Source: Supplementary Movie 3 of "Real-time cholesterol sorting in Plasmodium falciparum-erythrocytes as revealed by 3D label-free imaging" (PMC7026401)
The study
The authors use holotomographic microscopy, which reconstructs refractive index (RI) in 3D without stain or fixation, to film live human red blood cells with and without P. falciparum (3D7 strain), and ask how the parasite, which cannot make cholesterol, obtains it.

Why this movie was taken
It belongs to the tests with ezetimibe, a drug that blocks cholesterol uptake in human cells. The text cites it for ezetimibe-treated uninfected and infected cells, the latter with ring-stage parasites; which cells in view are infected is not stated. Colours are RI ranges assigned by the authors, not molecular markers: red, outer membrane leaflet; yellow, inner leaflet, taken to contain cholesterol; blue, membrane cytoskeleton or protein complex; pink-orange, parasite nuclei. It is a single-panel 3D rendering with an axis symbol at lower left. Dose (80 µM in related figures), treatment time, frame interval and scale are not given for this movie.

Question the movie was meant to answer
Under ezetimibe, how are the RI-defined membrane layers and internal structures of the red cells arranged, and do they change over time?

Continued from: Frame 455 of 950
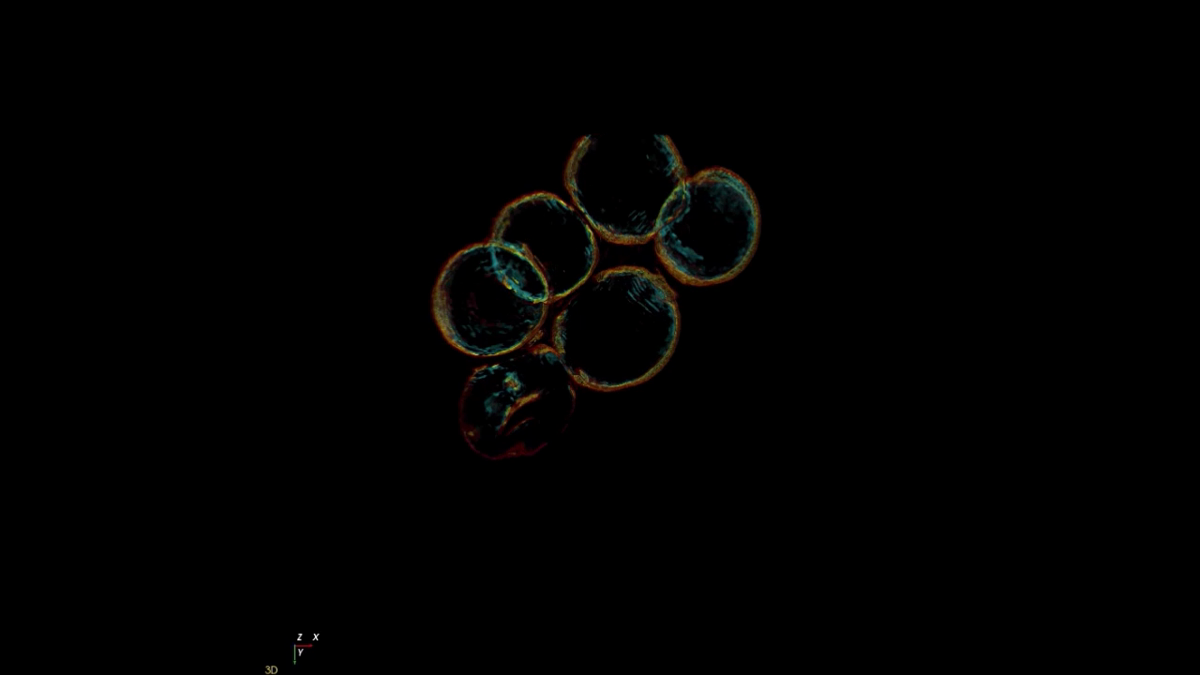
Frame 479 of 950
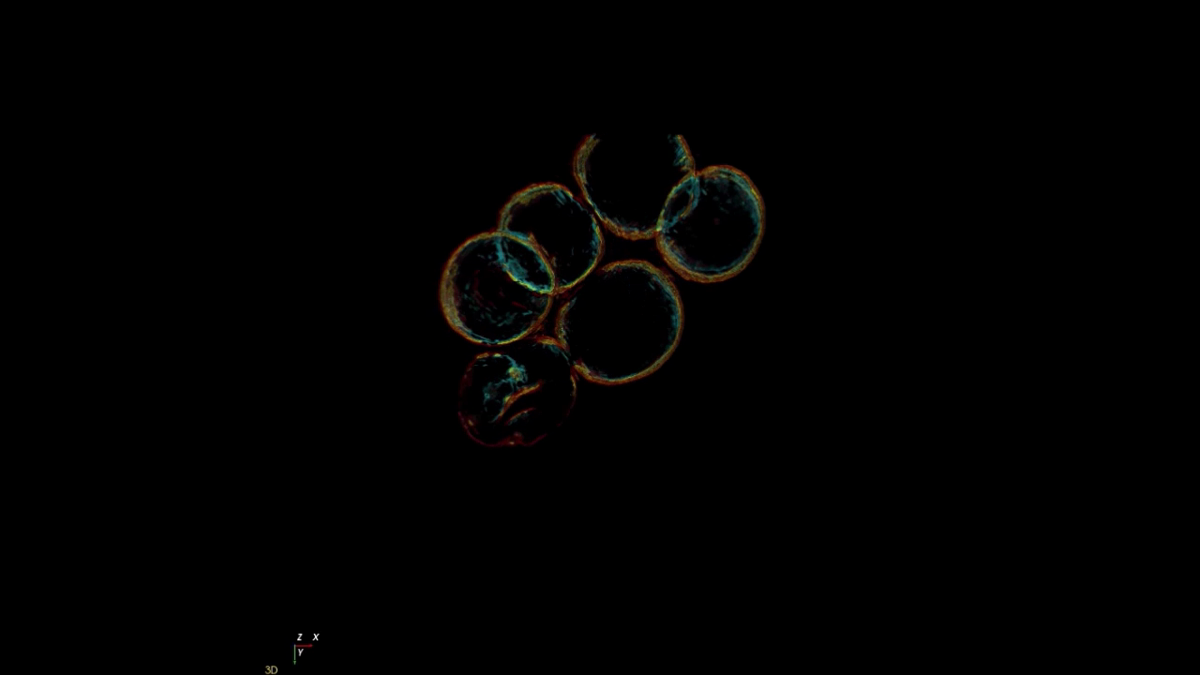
The six red cells turn together again as they drift. The leftmost cell swings up and around, the top cell moves across and the rightmost moves less, as expected if adhesion joins them while fluid carries them. Both overlaps deepen slightly rather than merely hold, so the paired cells are probably sliding further over each other.

The parallel lines vanish from the central and top cells, while the rightmost cell loses its broad skeleton/protein-range streak. Simultaneous loss in three neighbours favours a shared optical origin over three skeletons remodelling. The gap beside the central cell opens only slightly, so the fringes are either very sensitive to spacing or need something more, such as tilt. The inner-leaflet-range patch inside the left-hand overlap also fades, which need not mean cholesterol moved.

In the lowest cell, the body is now a compact inner-leaflet-range patch without a clear dark core, still beside the same two curved streaks. Skeleton/protein-range strands run from it toward the rim and those streaks. It could be a parasite, but attached folds of a collapsed membrane would look similar. The other visible rims stay layered under ezetimibe.

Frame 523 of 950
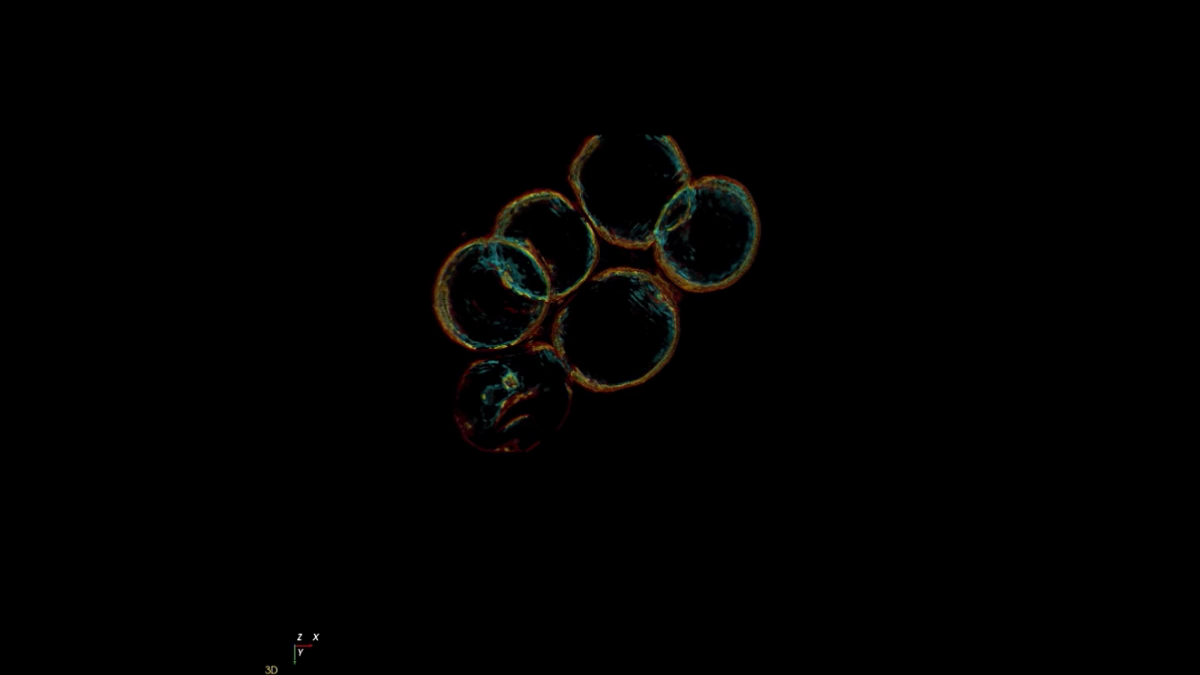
The six red cells drift together almost as a unit, with both overlaps kept. Only the rightmost moves noticeably relative to the others, edging toward the central cell until outer-leaflet-range material nearly bridges their gap. Evenly spaced lines return at the central cell's shoulder, then blur around an outer-leaflet-range patch. Their return as that neighbour approaches again suggests an optical contribution from close cell edges, rather than a rebuilt skeleton.

In the lowest cell, the compact patch first becomes a granular cluster, then a small body with an inner-leaflet-range shell around a darker, reddish core. The strand that joined it to the rim is no longer continuous, which weakens my attached-fold explanation and favours a separate body, possibly a parasite. The core still cannot be assigned to a nucleus. A smaller inner-leaflet-range speck sits beside it within a skeleton/protein-range loop.

The inner-leaflet-range patch also returns in the left-hand overlap, so its earlier fading was not lasting cholesterol loss. The other rims remain layered under ezetimibe.

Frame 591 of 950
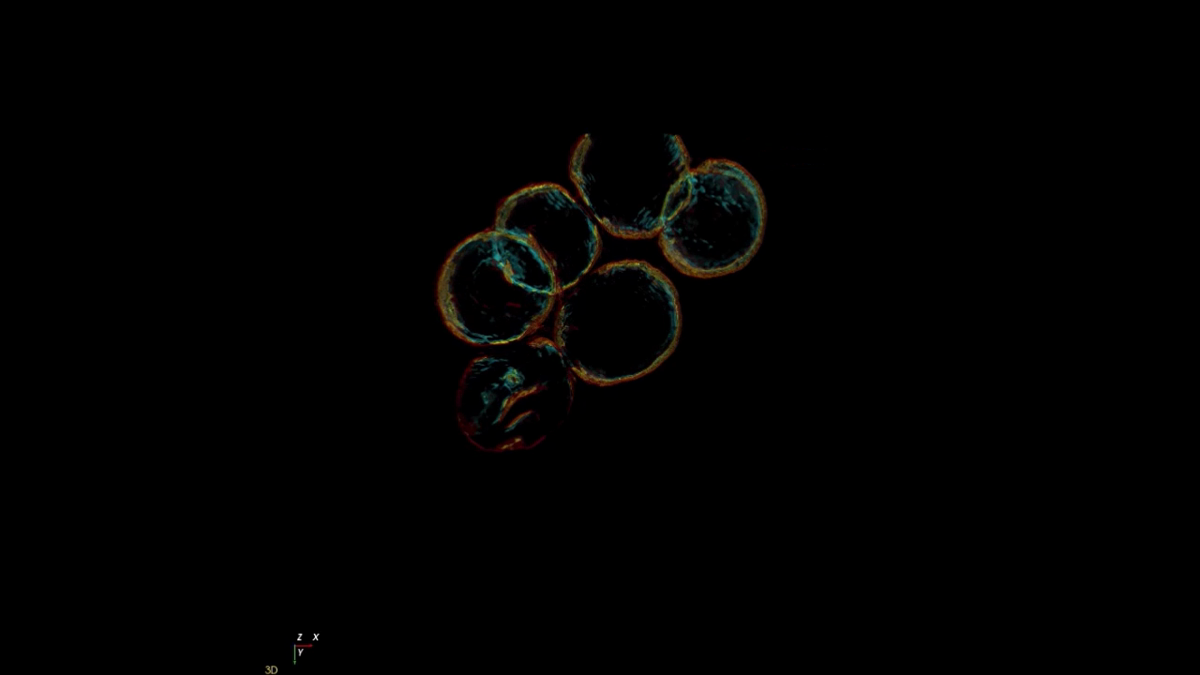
A passing red cell gives a useful control: it partly overlaps the central cell, then leaves without sticking, while the six stay linked. Where the two overlap, skeleton/protein-range streaks, inner-leaflet-range patches and outer-leaflet-range lines appear, then disappear with the visitor, and the central rim is left smooth. Neither cell could plausibly have built and dismantled a skeleton there, so optical mixing of stacked membranes is the likely cause. The lasting material in the left-hand overlap probably has much the same origin. The central cell's shoulder lines also shrink as the rightmost cell moves away, again linking them to close edges.

In the lowest cell, the shelled body lies clear of any overlap and keeps its place beside the two curved streaks, so this explanation fits it poorly. It holds its shell, then becomes irregular in the last step, while its smaller companion speck fades. A parasite changing shape or tilt remains plausible, but no nucleus is identifiable. The other rims remain layered under ezetimibe.

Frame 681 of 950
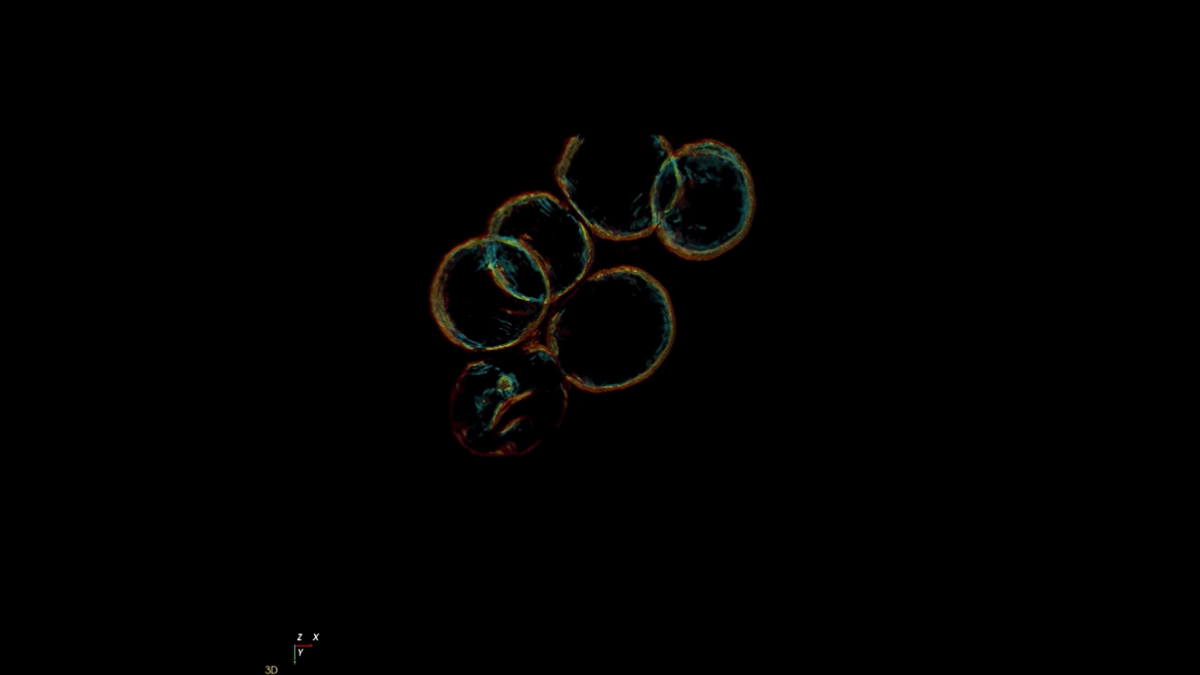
The rightmost red cell swings away from the central cell by pivoting along the top cell's edge, and their overlap narrows briefly before widening again without parting. The other contacts hardly change, so adhesion probably acts as a loose hinge while fluid carries the group. With its neighbour farther off, the central cell's shoulder stays free of the strong lines seen earlier, as expected if they depended on close edges.

In the lowest cell, the irregular patch becomes compact, then a rounded body with an inner-leaflet-range shell around a darker, reddish-orange core, clearest at the end. It remains beside the same two curved streaks, so this further return favours one persistent body that tilts or changes shape, probably a parasite; the core still does not establish a nucleus.

Outer-leaflet-range streaks thicken in the corner where the lowest, leftmost and central cells meet, probably stacked or closely apposed edges rather than shed membrane. Elsewhere the rims stay layered under ezetimibe.

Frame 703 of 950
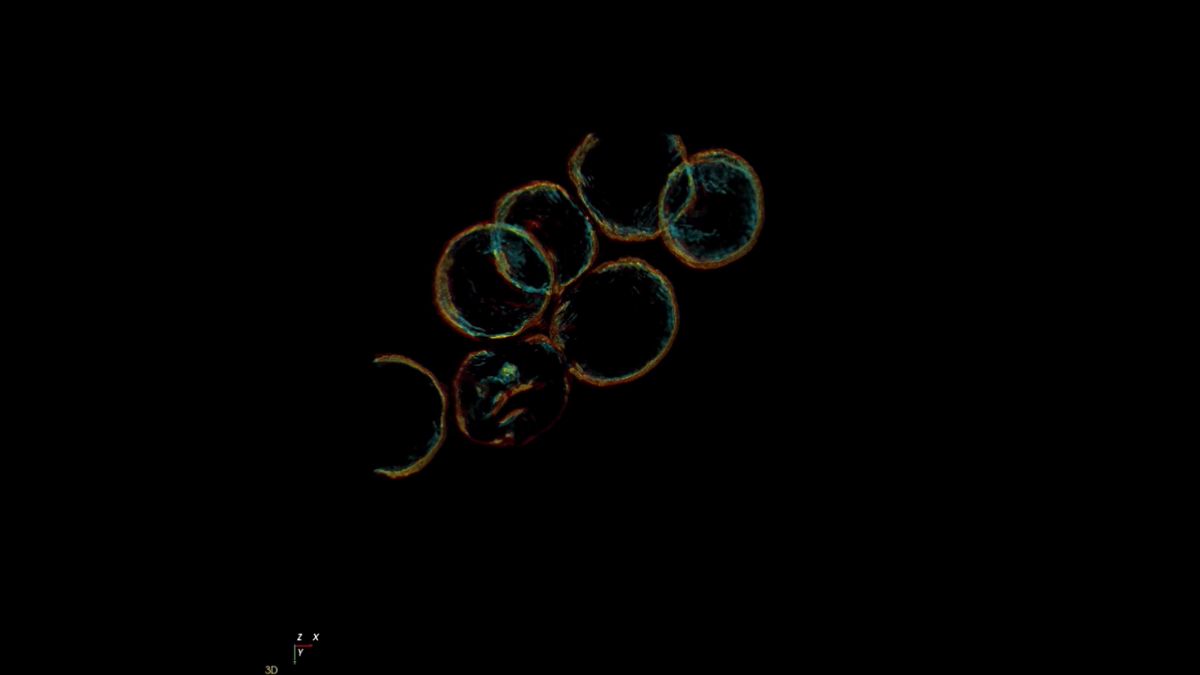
The six red cells turn together again as another loose cell arrives beside the lowest one. The leftmost cells rise, the top cell moves across and the rightmost swings down. Both overlaps deepen as they turn, so fluid is probably carrying a group in which adhesion lets paired cells slide further over each other. The newcomer, cut off by the edge of the imaged volume, has a layered rim and no visible contact.

The lowest cell's rim facing this neighbour becomes thicker and gains inner-leaflet range, while its far side stays thin. Such a quick, local gain fits tilt or the neighbour's optical effect better than cholesterol uptake, so I should not treat its thin rim as a fixed defect. Inside, the shelled body becomes a compact, irregular patch without a clear core, beside the same two curved streaks. A persistent parasite remains plausible but unproven.

Short parallel lines appear in the central cell where it faces the leftmost and lowest cells, again favouring fringes between close edges. The other rims stay layered under ezetimibe.

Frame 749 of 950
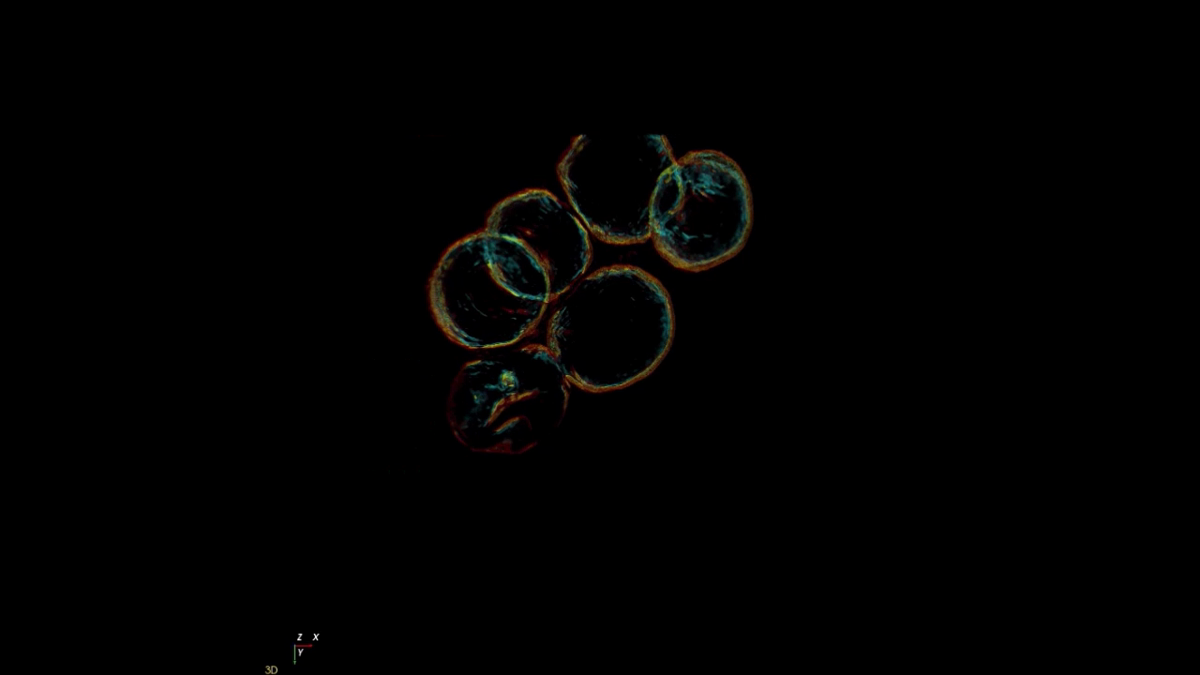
The lowest red cell's rim thins again once the neighbouring cell has drifted out of view, and most of the inner-leaflet range along that side is lost in the same step. A gain that comes and goes with a passing cell is unlikely to be cholesterol entering and leaving the membrane; the neighbour's optical effect, or tilt, explains it better. The edge of a loose cell appears briefly at the far side of the cluster, so cells are still passing.

Inside the lowest cell, the irregular patch rounds into a body with inner-leaflet-range material inside its skeleton/protein-range border. The nesting order is unchanged from earlier; only the reddish core is now hard to see. A smaller companion joined to it by a strand gains similar specks, then fades. Both stay beside the two curved streaks, so one or two parasites, or connected folds, remain possible.

The linked cells drift and turn slightly. Only faint lines appear at the central cell's shoulder and then vanish, in keeping with a rightmost cell that stays well away from it. The other rims stay layered under ezetimibe.

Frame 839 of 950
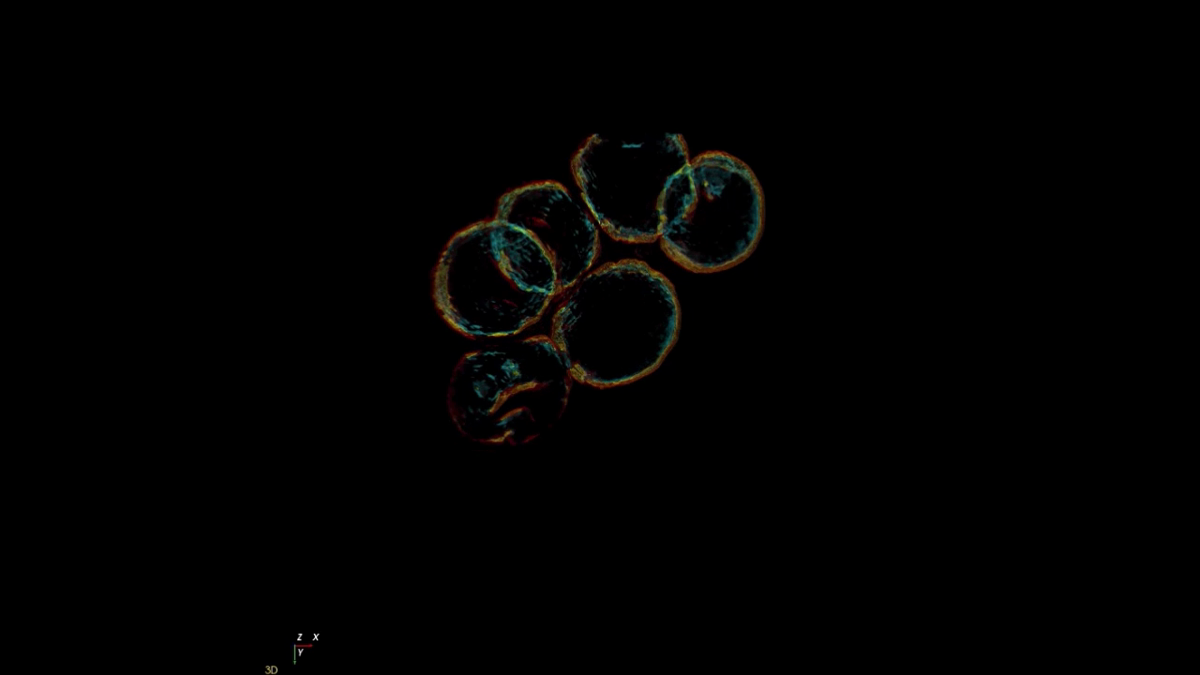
The lowest red cell keeps its internal body through most of this interval. The body rounds up with inner-leaflet-range material inside a skeleton/protein-range border, still beside the same two curved streaks. In the last step it loosens into a mostly skeleton/protein-range cluster, and its companion spreads out while the strand joining them breaks up. A parasite changing shape or tilt could do this.

However, several rims turn wavy in the same step and the rightmost cell's broad streaks shrink to a small patch, so a shared reconstruction effect may contribute. Neither cholesterol loss nor parasite breakdown can be inferred. The waviness could also be early crenation, which is known when red cell membranes are stressed, but one abrupt step is weak evidence for an ezetimibe effect.

The six cells drift back and forth, then turn slightly as the leftmost and lowest rise, with both overlaps kept. A small inner-leaflet-range patch appears where the central cell touches the lowest, probably from closely apposed edges. The five well-defined rims remain layered.

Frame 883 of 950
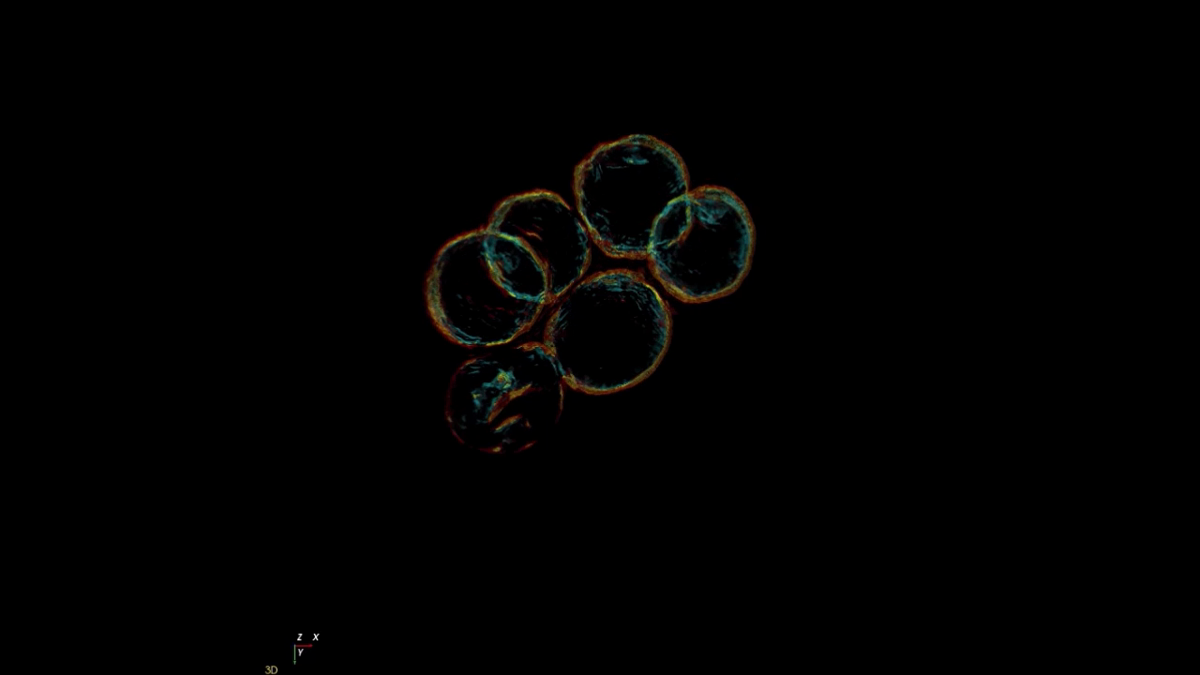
The rightmost red cell pivots back along the top cell's edge toward the central cell, mostly in the first of two steps. Their overlap holds, so adhesion still behaves like a loose hinge in drifting fluid. As the gap narrows, strong parallel lines return under the central cell's near edge and weaken only a little in the second step. This is the same link with a close neighbour seen earlier, and fits optical fringes better than a rebuilt skeleton; tilt may also matter.

The lowest cell's body survives its apparent loosening: it regains a compact ring-like form containing inner-leaflet range, while its companion becomes an open loop. Both then become irregular and a broad skeleton/protein-range bridge links them, still beside the two curved streaks. This argues against parasite breakdown, but cannot separate one or two parasites from connected folds.

The central cell's wavy rim becomes smoother, which weakens my suggestion of early crenation, but the rightmost cell's free edge becomes slightly bumpier and the top cell's outline stays uneven, so it is not excluded. The top cell drifts fully into view with a continuous layered rim, confirming its missing arc was cut off, not damaged under ezetimibe.

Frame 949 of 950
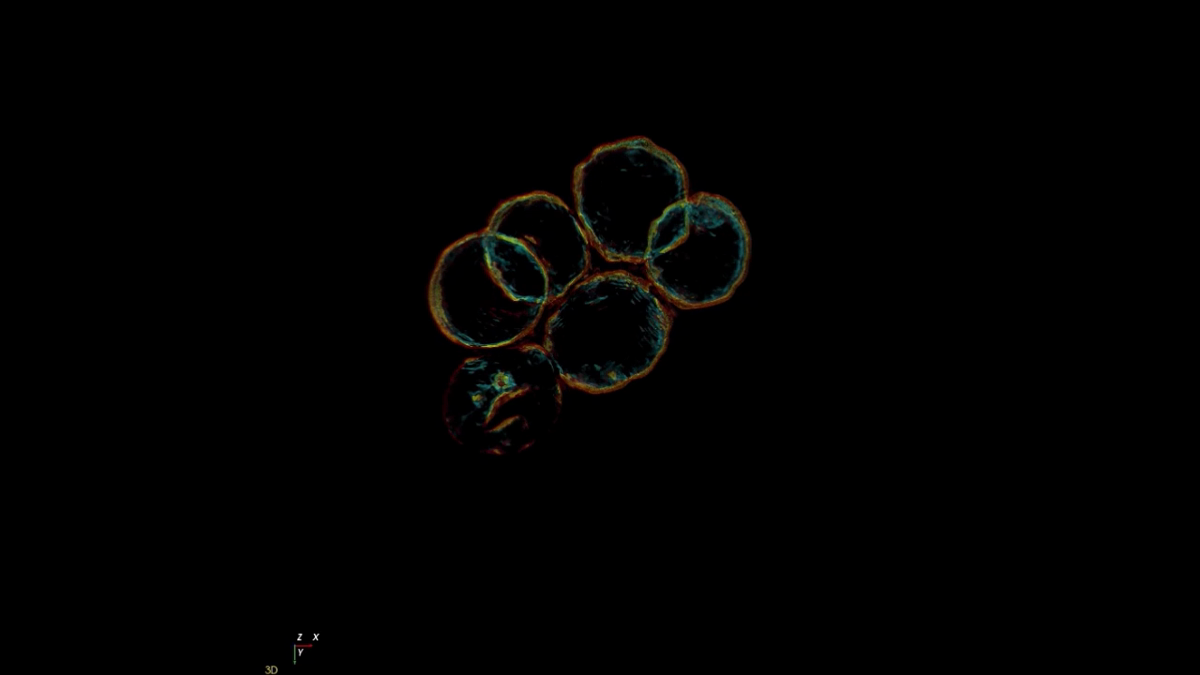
The rightmost red cell closes on the central one, pressing against it from the first of three steps. Outer-leaflet-range material fills their gap, probably from apposed edges. The central cell flattens along its upper edge, and parallel lines spread to its right side in the last step. A small skeleton/protein-range patch shows faintly at its free lower edge in the second step, then strengthens around an inner-leaflet-range centre as that edge turns wavy. With no neighbour visible there, close edges cannot explain this; buckled membrane or a reconstruction effect could. The rightmost cell's free edge is also bumpier than before and the top cell's outline uneven, so I cannot dismiss early crenation, but the movie ends before persistence can be tested.

In the lowest cell, the bridge thins, leaving a body with an inner-leaflet-range shell around a reddish core, and a compact companion, both beside the two curved streaks. The cell's free rim fades by about a third and breaks into short pieces, while its contents stay bright, so the loss is not a general dimming. Haemoglobin loss or tilt could cause it. Two separable bodies favour one or two parasites over a single connected fold, though no nucleus is proven. The five well-defined rims keep their layering throughout under ezetimibe, but without untreated cells this cannot show whether cholesterol uptake changed.

